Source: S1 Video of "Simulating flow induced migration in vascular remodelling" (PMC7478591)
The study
The authors film blood vessels in the yolk sac of living quail embryos, measure blood flow, and use these data with cell-culture experiments to build and test an agent-based computer model of how the vessel network changes shape.

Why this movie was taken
It is an example of the live time-lapse data behind the model, begun just after the onset of blood flow. Endothelial cells, which line the vessels, are labelled by injecting AlexaFluor 488-acetylated LDL into the circulation (green); unlabelled areas are avascular regions. Fluorescent microspheres were also injected in these experiments to track flow, but the caption names only the AcLDL label. Single panel, upright fluorescence microscope; no experimental treatment is stated. The paper says images were taken every 15 min over 8 h, but the file has about 87 distinct frames, more than that schedule gives, so the interval and total time of this movie are unsure. No clock or scale bar is visible in the first and last frames.

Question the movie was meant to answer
How, if at all, do the labelled vessels and the unlabelled avascular regions change in shape and size over time?

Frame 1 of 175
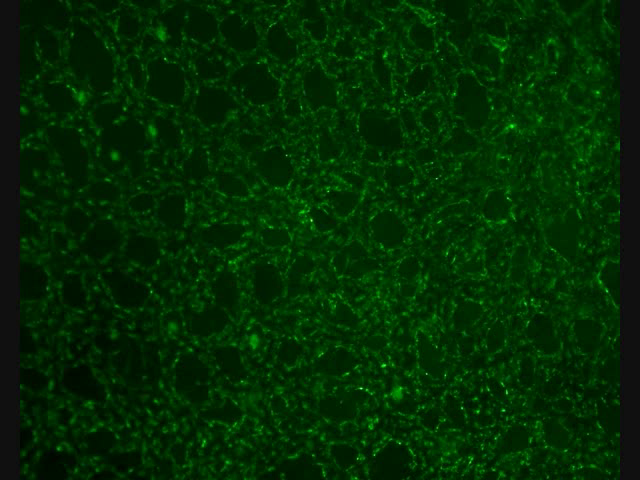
The yolk sac of this quail embryo carries a primary capillary plexus, a sheet of interconnected endothelial tubes laid down by vasculogenesis before the heart drives blood through them. Endothelial cells take up injected AcLDL through scavenger receptors and store it in endosomes and lysosomes, so the label marks the cells as scattered puncta rather than tracing their membranes or the blood. The dark gaps are avascular islands, tissue pillars that the vessels run around. From other work, the onset of flow exposes this endothelium to shear stress and pressure; its cells polarise and migrate, some channels widen or fuse into arteries and veins, and others regress. The movie asks whether vessels and islands change shape as this begins.

At this moment the network is still an immature honeycomb. Many islands are round to oval, rimmed by labelled endothelium, and separated by vessels of broadly similar rank, with no clear arterial or venous tree. The plexus is not uniform, though: on one side the islands are crowded and distinct, while toward the opposite side labelled endothelium forms broader, more continuous areas with fewer islands, perhaps where channels are already wide or merging. The few larger, blurred bright bodies are probably strongly labelled cells or clumps, possibly phagocytes. A single frame cannot show flow or its direction.

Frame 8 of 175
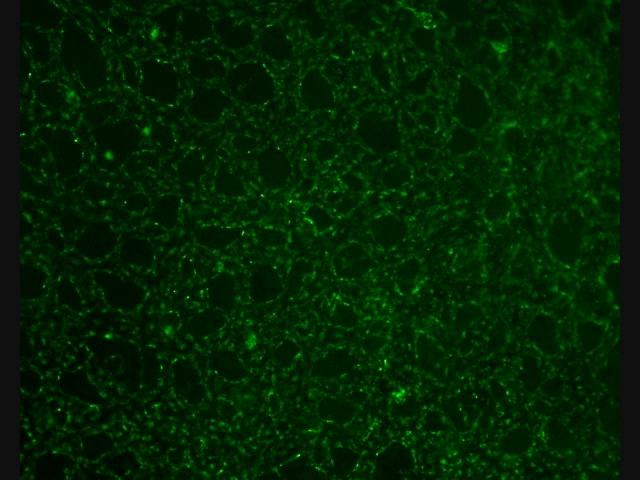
The plexus keeps its layout over this interval: the endothelium goes on bordering much the same avascular islands, with no clear vessel fusion, loss or sprouting. Individual puncta along the rims do change position, as they would if endothelial cells, or the endosomes inside them, were moving, but they cannot be followed one by one here. Neighbouring islands and the large bright bodies shift together by a small amount, slightly outward on the two sides, so the tissue is moving as a sheet. Slight stretching of the growing yolk sac could do this, as could a change in tilt or focus.

The bright bodies keep their places beside or within islands, which argues against freely circulating cells. A large oval island now stands out in the side I described as more continuous. Much of that apparent continuity was probably blur, since the focal plane shifted, so sharper rims elsewhere should not be read as remodelling either. One small island near that region looks less distinct, perhaps narrowing, but this is unconfirmed.

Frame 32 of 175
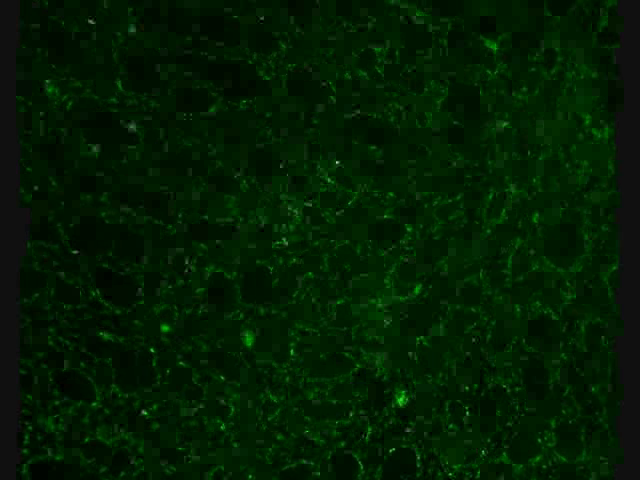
The plexus is remodelling locally while the mesh as a whole stays in place. Low in the tissue, beside the brightest labelled body, endothelium gives way to a small dark gap without the beaded rim of an avascular island. A channel may be opening out there, although unlabelled tissue would also look dark. Near the middle, two neighbouring oval islands persist and a slit-like one beside them stays narrow, but a small round one next to a large bright body loses its outline as puncta fill its place. Endothelial cells may be closing over it, though a focus change could also hide it.

On one island's rim, scattered AcLDL signal gives way to a compact bright body, perhaps a cell concentrating label or a phagocyte arriving. At the end the sheet shifts in one step, about three times as far on the upper crowded side (outward and up) as on the upper diffuse side, and the labelled bodies ride with it, supporting tissue-bound cells. The abrupt dimming and broken rims that come with this step are blocky video compression, not vessel regression.

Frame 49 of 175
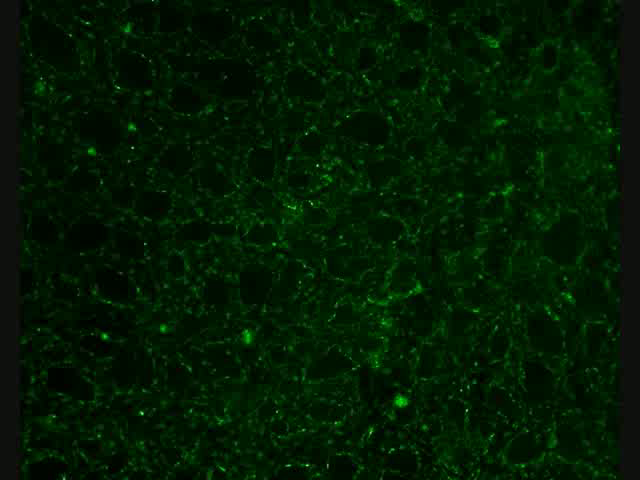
The plexus comes through this interval as a honeycomb: once the compression-smeared picture sharpens, endothelium again rims many round to oval islands, including the large one on the more diffuse side and the neighbouring pair near the middle. That persistence supports reading the earlier dimming as loss of image detail rather than regression. No arterial or venous trunk has clearly emerged, and I cannot confirm that the small island suspected of closing has done so.

The dark gap beside the brightest low body persists through the smeared frames and looks somewhat wider at the end, so it is probably a real local opening of the mesh. Beyond the central bodies, patchy AcLDL signal forms a slanting streak with fainter signal trailing away from it. It stays put as the picture clears. Endothelial cells may be elongating or crowding along a channel, as they can under shear, but a phagocyte or a focus change could look similar.

The large bright bodies barely move, further evidence that they are tissue-bound. The smeared frames prevent tracking of individual cells or reliable comparison of island areas.

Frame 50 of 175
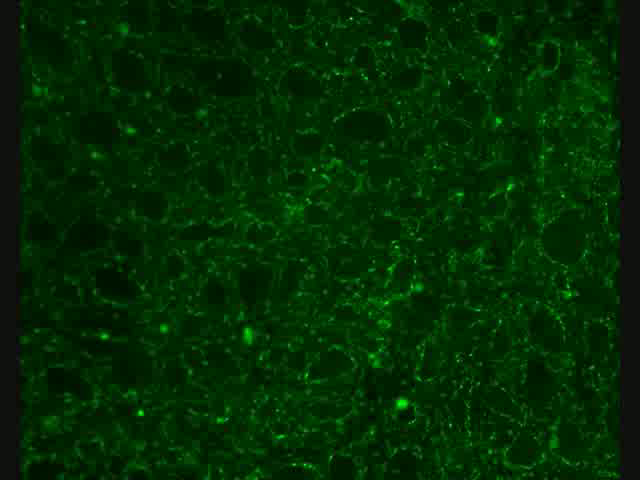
The plexus shows no clear remodelling over this single step. The endothelium keeps its honeycomb layout, and the large island on the more diffuse side now has an almost continuous beaded rim of AcLDL puncta without having obviously grown or shrunk. That rim fits labelled endosomes in endothelial cells lining the channel around an avascular pillar. The signal rises across vessels and islands alike within one frame, so it reflects the picture refreshing, not a burst of AcLDL uptake.

The slanting streak I called probably real has partly broken up: one end is now a compact spot with patchier signal trailing from it. This weakens the idea of a cell elongating under shear and leaves a row of separate labelled cells or a phagocyte equally possible.

The large bright bodies remain beside their islands, with only slight shifts. Endothelial migration may be continuing, but no cell can be followed here, and no channel visibly fuses or regresses.

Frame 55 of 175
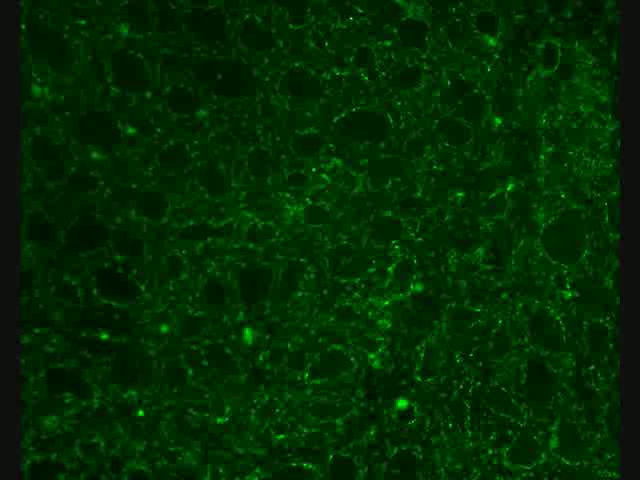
This interval adds no new view of the plexus. Every part of the tissue stays exactly in register while fine detail keeps filling in, so these frames almost certainly repeat one time point. The unchanged large island on the more diffuse side, with its beaded AcLDL rim, therefore says nothing about whether endothelial cells are migrating or how fast.

Several smaller islands, including a round one near the central cluster of labelled cells, gain cleaner edges without moving. That is recovered picture detail, not new lumen or tissue-pillar formation. It also cautions against reading an island's earlier loss of outline as closure by endothelial cells.

The compact spot with its slanting tail, the large bright bodies and the dark gap beside the lowest of the central bodies are all still there, as they must be if no time has passed.

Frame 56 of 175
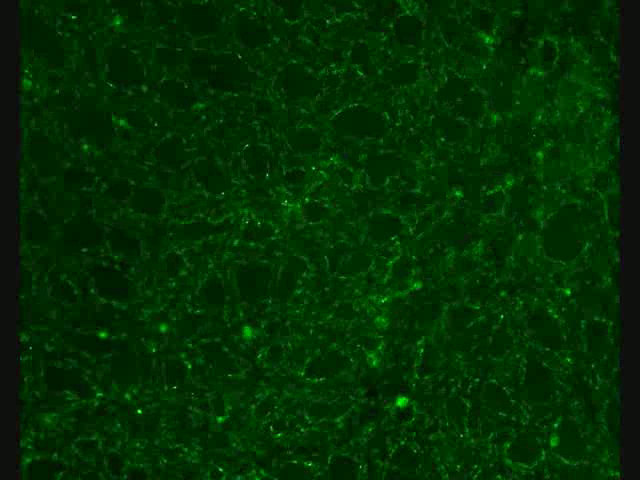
The yolk sac tissue deforms as a connected sheet over this step, carrying its vessels along. In the upper part of the crowded-island side, islands and labelled bodies shift together, outward and up. The shift is smaller across the middle and on the more diffuse side, and almost nil among the bodies below. That gradient, unlike a uniform drift, suggests slight stretching. Growth and spreading of the yolk sac could pull on the plexus this way, though tilt or lens distortion could contribute. It is too coherent to be individual endothelial cells migrating.

The islands keep their neighbours and approximate shapes, and no channel clearly fuses, splits or regresses. The labelled bodies travel with adjacent islands, stronger evidence that they are held in the tissue. The large island's beaded rim softens and one nearby body dims, but detail was lost in this frame, so neither shows endothelial retreat or loss of AcLDL. Any real reshaping must be judged relative to neighbouring islands, after discounting this tissue motion.

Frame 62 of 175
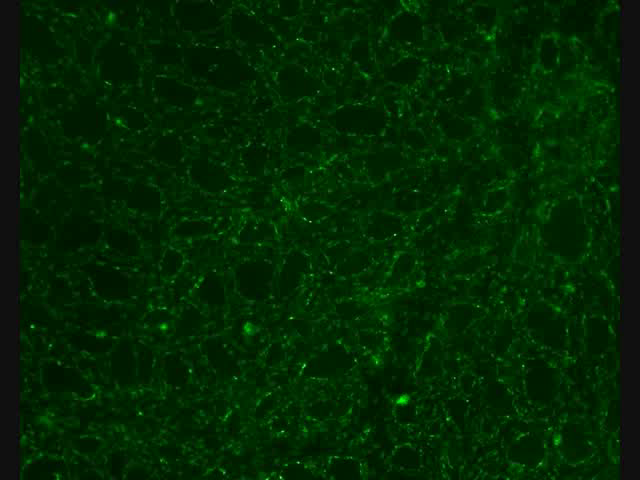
The plexus is beginning to open along an oblique line. The dark gap beside the lowest central body now reaches upward toward the slanting streak, with a row of AcLDL puncta along its diffuse-side edge. Higher up, a second thin dark strip lies between the mesh and the hazy mass at the top of the diffuse side. The two line up, so one channel may be opening piecemeal, though a strip of unlabelled tissue could look the same. Elsewhere the honeycomb is kept.

The yolk sac sheet also deforms slightly. Labelled bodies on the crowded side move outward and up, those on the more diffuse side move slightly outward and up, and some between them hardly move sideways. This divergence could reflect stretching, or tissue parting along the opening.

The new view makes many islands darker and their rims clearer; this is recovered detail, not avascular tissue opening up. The large island on the diffuse side looks straighter-sided and an upper central one flatter, but blurred edges beforehand make both uncertain. The slanting streak breaks up into separate puncta, which weakens my earlier idea of one cell elongating under shear.

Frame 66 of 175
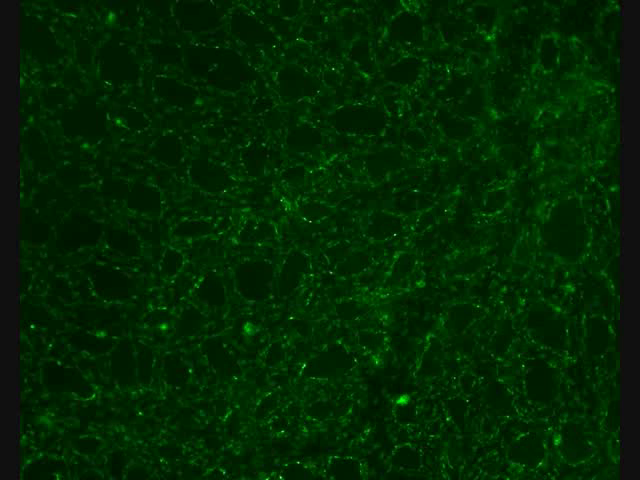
The plexus is not seen at a new time here. Labelled bodies, islands and the oblique dark lane hold exactly the same places, so these frames probably repeat one view, and the stillness says nothing about the sheet's deformation or endothelial migration.

Fine detail returns without movement, and the endothelial rims become easier to follow. The large island on the diffuse side regains a curved outline, so its straighter sides in my last note were probably compression rather than stretching or endothelial movement. The upper central island, by contrast, remains a wide, flattened oval with a cleaner rim. Its shape is therefore probably real, though whether it recently flattened is still unproven. Near the middle, the island beside the round one resolves as a narrow, slanted oval bordered by AcLDL puncta, showing that this avascular pillar persists and its neighbouring channels have not merged across it.

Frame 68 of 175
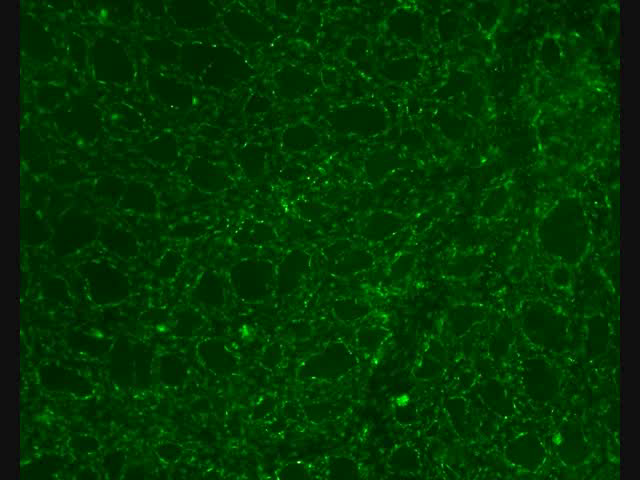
The yolk sac sheet deforms again and carries its plexus with it. Labelled bodies at the upper edge of the crowded-island side move outward and up, those lower on that side move slightly outward and down, and the brightest body below the centre stays almost fixed. This spreading fits tissue stretch better than uniform drift, though tilt remains possible.

The oblique dark lane is clearer. From the brightest low body it runs up past the streak, with AcLDL puncta along parts of both sides and fine puncta inside it, and a thin dark strip continues its line beside the hazy mass at the top. Interiors of most avascular islands look smoother, so endothelium may roof or floor the lane, as it would in a widening channel.

Against the shared motion, the islands mostly keep their neighbours. On the crowded side, one becomes rounder and several lower ones gain continuous AcLDL-dotted rims; these were poorly resolved before, so the endothelium need not have opened new pillars. The slit-like island above them loses some of its outline, perhaps as endothelium closes in, but this needs to persist. Signal also rises inside the islands, which argues against new AcLDL uptake.

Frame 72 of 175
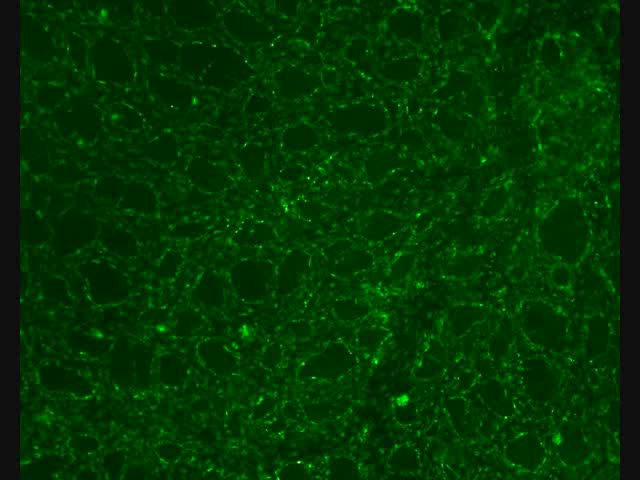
The plexus is again shown at one time only: islands, labelled bodies, puncta and the oblique dark lane are in identical places throughout. The stillness therefore carries no information about endothelial migration or about whether the sheet is still deforming.

On the crowded-island side, some island borders become slightly smoother while their neighbouring puncta stay in place. The endothelium has therefore not advanced or retreated there; picture detail is still filling in. The slit-like island I suspected of closing is still a narrow unlabelled gap with puncta along its sides, so the channels flanking it have not clearly merged, and its earlier loss of outline remains weak evidence for endothelial cells moving in.

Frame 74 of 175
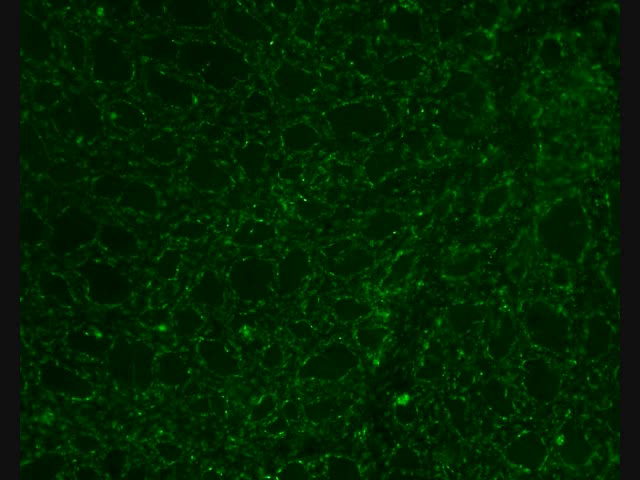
The yolk sac sheet shifts slightly again, carrying the plexus with it. A labelled body at the upper edge of the crowded-island side moves outward and up, and one low on the diffuse side moves slightly outward, while the bodies below the centre barely move. This again fits gentle stretch, though tilt could contribute.

Within that shared motion, endothelial borders change locally. The upper central island now has a domed upper rim and looks taller, so the flattening I called probably real was either transient or badly resolved. On the diffuse side, an island among the lower ones loses part of its continuous rim to scattered AcLDL puncta. Endothelial cells may be rearranging there, but it needs to persist. The slit-like island stays open, further weakening the idea of closure.

Islands and vessels darken together as the picture refreshes, which is not loss of AcLDL. No channel clearly fuses or regresses.

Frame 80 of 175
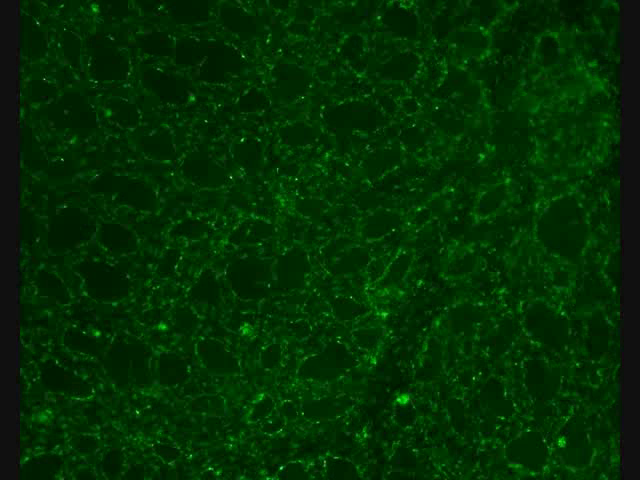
The yolk sac sheet deforms again and the plexus rides with it, all in one refresh after unchanged frames. Bodies and islands in the upper crowded side shift outward and up, the bodies below the centre barely move, and the body low on the diffuse side moves slightly outward and down. The upper central island and tissue high on the diffuse side also shift toward the crowded side. I therefore correct my picture of simple sideways spreading: this looks more like oblique stretch with some shear or rotation, though tilt remains possible.

Most avascular islands keep their neighbours and shapes, including the large one on the diffuse side. Near the middle, the AcLDL-dotted partition between two adjacent islands fades, so they nearly run together. If it persists, endothelium may be withdrawing from that narrow channel, but blocky compression could erase it equally well. Signal rises across vessels and islands alike, so it does not indicate new AcLDL uptake.

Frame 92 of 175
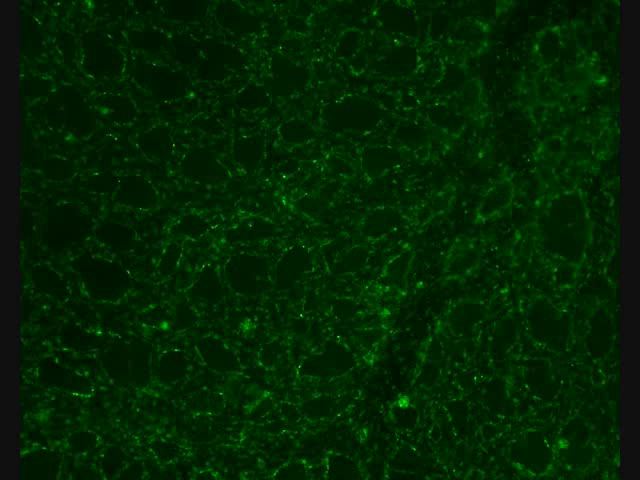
The plexus is opening a continuous oblique corridor. The middle of the dark lane, until now a thin line, roughly doubles in width by the end of this interval and joins the gap below the centre to the dark strip beside the hazy mass at the top. AcLDL-marked endothelium borders parts of it on both sides. A channel forming as smaller ones merge would do this, but unlabelled tissue between parting sheets could too, and no flow is visible. The surrounding honeycomb persists and the sheet deforms a little further, mainly on the upper crowded side.

The AcLDL-dotted partition between the two middle islands is clear again, so its fading last time was probably lost picture detail, not endothelial withdrawal. Low in the tissue, below the central bodies, a small oval island loses its open centre partway through, and a slanting band of signal stays in its place. Endothelial cells may be closing over the pillar and joining the channels beside it, but that patch is also soft, so focus could hide the gap.

The large diffuse-side island remains open and looks more elongated along its smooth outer rim. The general dimming affects vessels and islands alike, so it does not show AcLDL loss.

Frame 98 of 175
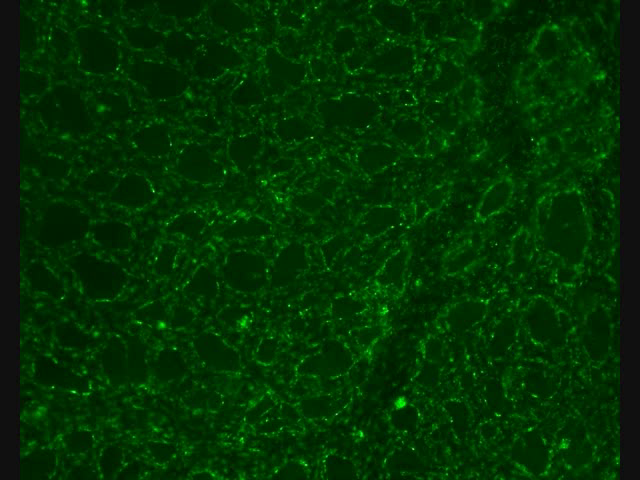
The yolk sac sheet deforms a little further and the plexus rides with it. Islands and labelled bodies high on the crowded side move outward and slightly up, bodies nearer the centre move less, and the body low on the diffuse side hardly moves. This gradient again fits oblique stretch, or tissue parting along the dark corridor, which keeps its new course.

The large diffuse-side island now has AcLDL puncta along both its inner and outer rims and is taller than wide, so its elongated form is probably real. A slender slanted island beside it also stays open within a clear rim.

Low in the tissue, the slanting band I took for possible closure breaks into rows of puncta with narrow gaps between them. The oval opening does not clearly return, so closure is weakened but not excluded. On the crowded side, puncta line up obliquely between islands; endothelial cells may be aligned along a channel, but recovered detail could also reveal this. The overall brightening includes avascular islands, so it is not new AcLDL uptake.

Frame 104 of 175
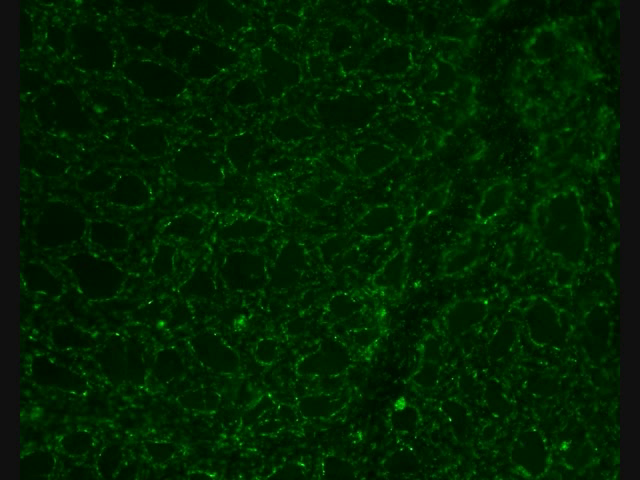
The oblique corridor becomes the clearest feature of the plexus. Its upper part, beside the hazy mass, darkens against its banks and widens a little, and the dark band can be followed from there down to the bright body below the centre. Endothelium on the crowded side shifts outward while the bodies below the centre and low on the diffuse side barely move, so the banks may be parting, although stretch of the whole sheet would give the same gradient.

Beside the central bodies, a vague dark gap becomes an oval avascular island with an almost complete AcLDL-dotted rim. The small round island below it also has a cleaner outline. Endothelial cells may be settling around these pillars, but both gaps existed before, so sharper focus or recovered detail is the simpler reading.

The oblique row of puncta on the crowded side has largely broken up, so it no longer supports my suggestion of endothelial cells aligned along a channel. On the diffuse side, the slanted island looks slightly broader and the large one keeps its tall form, so neither is closing. Vessels and islands dim together, so this is not AcLDL loss.

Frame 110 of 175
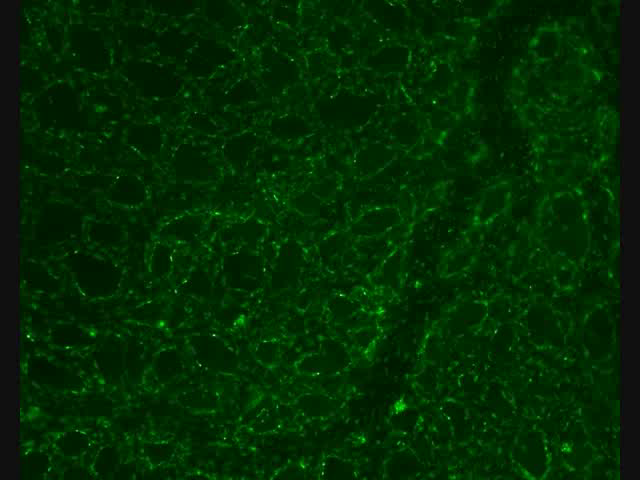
The endothelium edges the oblique corridor more clearly: slanting rows of AcLDL signal now stand out on both sides of the dark band beyond the central bodies, and its middle and lower parts widen slightly. Endothelium may be lining the banks of an early larger vessel, but a tissue fold or out-of-focus strip could look the same, and no flow is visible. Away from it, the labelled bodies nearly keep their places and the main avascular islands persist.

On the diffuse side the AcLDL-dotted rims of the large, slanted and lower islands break up together as the picture turns blocky, so this is lost detail rather than endothelium retreating. The large island also picks up a faint band of signal across its middle, too blurred here to interpret. The oval island beside the central bodies loses the rim it had just gained, which supports my view that its appearance was not endothelial cells settling there.

On the crowded side, one narrow upright island gains a clearer rim without obviously changing size.

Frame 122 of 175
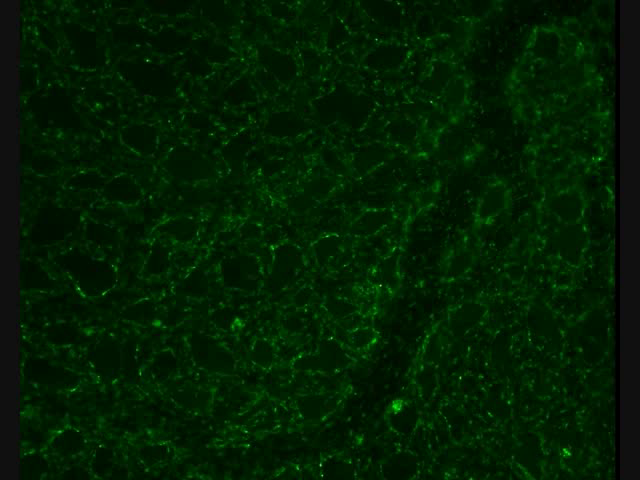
The plexus divides its large diffuse-side avascular island. A thin arc of AcLDL puncta now crosses what was a single tall opening, leaving a rounded upper island above a lower one. Endothelial cells bridging the pillar would do this, as a new connecting channel forms, though a vessel at another depth coming into focus could look similar.

The broad oblique corridor now reads as one continuous dark band, with AcLDL-marked endothelium along much of both sides and sparse puncta inside. It keeps its course and widens a little, roughly by a tenth, so it is probably a real structure, perhaps an emerging larger vessel whose roof and floor lie out of focus. But unlabelled tissue normally means avascular here, so a long avascular strip or fold remains possible without visible flow.

On the crowded side, a large island flares at its outer upper shoulder while its lower rim stays lined with puncta. Endothelium may be giving way there, though recovered detail could reveal an older outline. Two islands near the middle show clear arched rims.

Crowded-side bodies shift outward more than the others. The image border moves too, so only this relative displacement supports stretch.

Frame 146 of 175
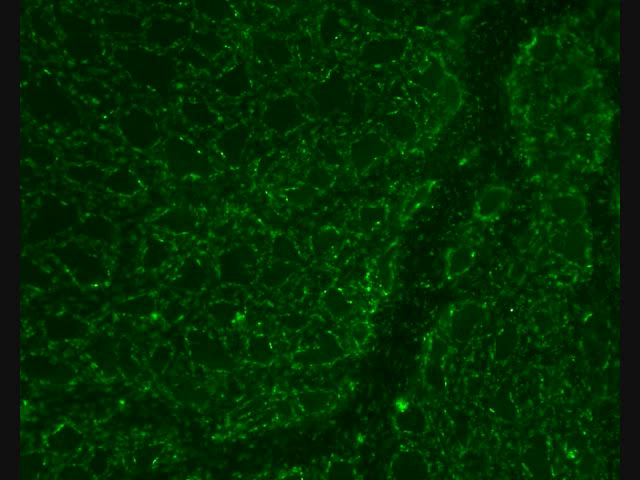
The plexus is probably consolidating a larger vessel: the broad corridor keeps its course, widens by roughly a tenth to a quarter along its length, and has smoother, more continuous AcLDL-marked borders, including a curved one near its upper end. Its lower end darkens and broadens as it bends toward the crowded side. Two islands in or beside it become separate ovals with their own rims. The upper one was already visible, while the lower emerges from vague signal and then persists. Endothelium wrapping isolated tissue pillars within a widening channel would look like this, which favours a vessel over an avascular strip, though no flow is visible.

The partition across the large diffuse-side island strengthens and holds in every new view, so the island is probably truly divided. Below the central bodies, the band I once considered possible closure is now several slender rows of puncta, roughly parallel to the corridor's bend. Endothelial cells may be aligning there, as they do under shear elsewhere.

The crowded-side island's flared shoulder and beaded lower rim are less distinct, so my suggestion of endothelium giving way is unsupported. Bodies on opposite sides of the corridor separate slightly, fitting its widening. Late brightening includes the islands, so it does not show AcLDL uptake.

